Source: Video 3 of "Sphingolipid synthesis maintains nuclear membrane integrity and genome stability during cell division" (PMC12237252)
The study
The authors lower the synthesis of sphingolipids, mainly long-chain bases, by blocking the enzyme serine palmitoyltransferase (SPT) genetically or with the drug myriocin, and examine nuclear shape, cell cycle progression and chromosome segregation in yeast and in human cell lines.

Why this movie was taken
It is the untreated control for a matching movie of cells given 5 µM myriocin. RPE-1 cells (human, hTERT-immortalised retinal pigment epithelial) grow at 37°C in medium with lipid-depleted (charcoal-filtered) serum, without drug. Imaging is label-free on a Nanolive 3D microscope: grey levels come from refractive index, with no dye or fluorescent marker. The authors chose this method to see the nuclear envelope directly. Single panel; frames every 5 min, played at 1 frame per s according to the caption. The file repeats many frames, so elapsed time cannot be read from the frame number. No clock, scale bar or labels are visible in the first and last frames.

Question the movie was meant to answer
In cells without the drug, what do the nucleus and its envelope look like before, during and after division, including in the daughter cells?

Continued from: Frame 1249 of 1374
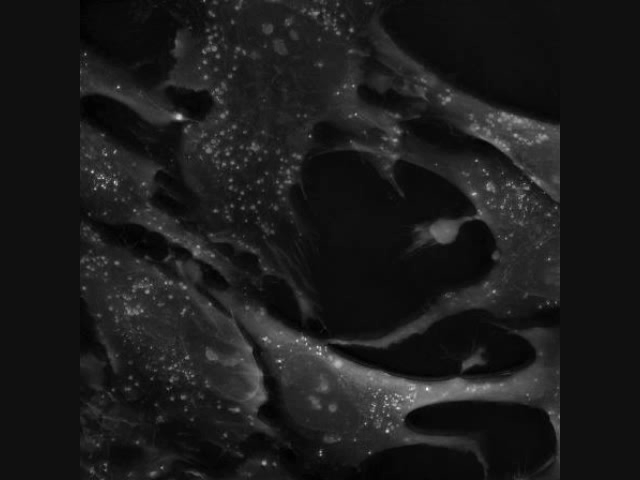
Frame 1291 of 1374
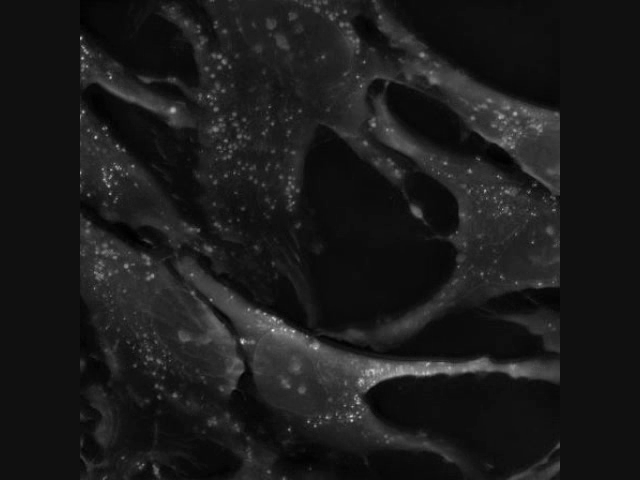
The lower daughter's envelope can again be followed as a thin, almost complete oval around several compact nucleoli, with no lobes or buds. It is about as clear as the best earlier views of either daughter, so the rebuilt shape is holding for hours after division. In the upper daughter only part of the nuclear edge can be traced, faintly and without lobes, and the upper cell's envelope, traceable along one side, is also smooth.

The lower daughter is elongating. It pushes a tapered process between the lower left cell and the upper cell, while its opposite end thins into a brighter band. That band's lower margin becomes scalloped, then mostly smooths into a taut arc as the opening beneath widens, probably through local release of adhesions followed by actomyosin contraction. Some granules spread into the band and under the nucleus, loosening the cluster.

The upper daughter's arm thickens but keeps its contact with its sister. A narrow process from beside the upper cell lengthens and finally bridges to the upper daughter, enclosing a small gap.

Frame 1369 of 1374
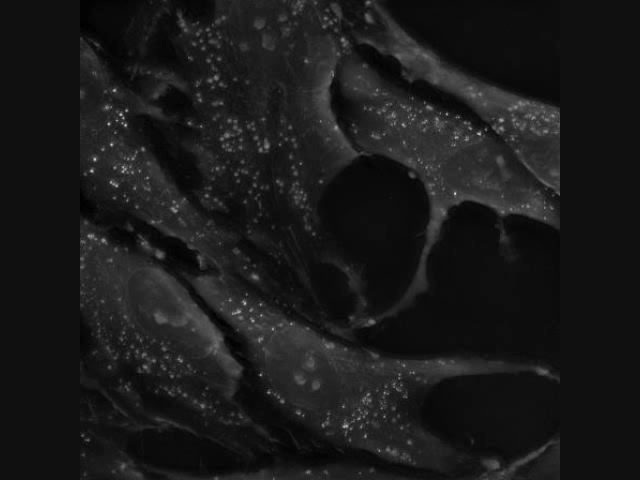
Both daughters end the movie in interphase with smooth nuclei. The upper daughter moves inward, bringing its nucleus back into view: a faint oval, traceable in part, surrounds several nucleoli without visible lobes. The lower daughter keeps its rounded envelope and compact nucleoli, and the undivided lower left neighbour shows a similarly smooth oval. This supports normal nuclear rebuilding with SPT active, but it rests on one division and needs the matched myriocin movie to show whether sphingolipid synthesis matters.

The lower daughter flattens and dims, and its granules spread out beside the nucleus. The upper daughter's arm thins steadily into a narrow strand but keeps its hold near its sister, probably stretched between persistent adhesions as the cell body moves away.

The process bridging from beside the upper cell swells into a rounded bead, then is lost early, so that contact was temporary. Later, another from the upper cell's margin reaches the arm's tip, while stalked protrusions beneath the upper daughter form and mostly retract.

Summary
RPE-1 cells crawl by extending thin sheets, making temporary contacts and pulling in their margins. Their nuclei stay smooth ovals with discrete nucleoli. Times are file frame numbers; each acquired image is held for six file frames, so at 5 min per image the movie holds 229 images and covers about 19 h.

Until about frame 691 all followed cells are in interphase. The lower right cell's nucleolus then fades, and its nuclear border, still visible at 817, is lost by 823. Condensed chromosomes are plain at 829, gather at the equator by 835, form a tight plate at 841 and have begun to separate by 847, some 15–25 min after the border is lost; by 853 they are far apart, as the cell rounds on its tethers. By 859 a thin bridge with a probable midbody joins two daughters. The lower daughter respreads by 865 and the upper by 871. Interphase-like nuclei with small nucleoli emerge by 895, about 40 min after early anaphase. The sisters' last visible link breaks between 1057 and 1063, and both migrate with smooth nuclei to the end.

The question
The movie answers it partly: clearly for nuclear shape before and after division, less so during it. Before division, envelopes are smooth, closed ovals (frame 691, and the mother shortly before 817). In mitosis no outline is visible around the chromosomes (829–853), consistent with breakdown. Partial envelopes return by 895; the upper daughter's is a nearly continuous oval by 1003, and the lower daughter's by about 1135, still smooth at 1291. Neither shows obvious lobes or buds. Envelope reassembly was hidden by granules (859–871), so its timing and early shape are unknown, as is whether the envelopes are sealed. Only one division was followed, and SPT's role needs comparison with the myriocin movie.

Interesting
1. The sisters' link outlasts respreading: it breaks about 170 min after the bridge is first seen (859 to 1057–1063), and afterwards the midbody remains near the lower daughter. Abscission may be late, or only a membrane tether persisted; one sister may inherit the remnant. Confidence: moderate for the lasting link, low for inheritance. Test: image tubulin, CEP55 and CHMP4B live, and test cytoplasmic continuity by photobleaching.

2. The lower daughter respreads first, along attachments kept by the rounded mother (859–865). Surviving retraction fibres are known to guide daughters into the mother's footprint (PMC7614879); here they may also make sisters asymmetric. Confidence: moderate for reuse, low for cause. Test: image active integrin and paxillin, or cut tethers by laser on one side.

3. The brightest perinuclear granules of the upper, middle left and lower left cells look roughly a tenth narrower just before 823 than at frame 1, and do not return to their starting width. Cells in lipid-depleted serum may be consuming lipid droplets, perhaps supplying membrane. Confidence: low, because the change is small and smaller still by a second measure, and granule identity is unproven; loss of focus should widen them instead. Test: track BODIPY-stained droplets in 3D, with lipase (ATGL) inhibition and serum-lipid add-back.

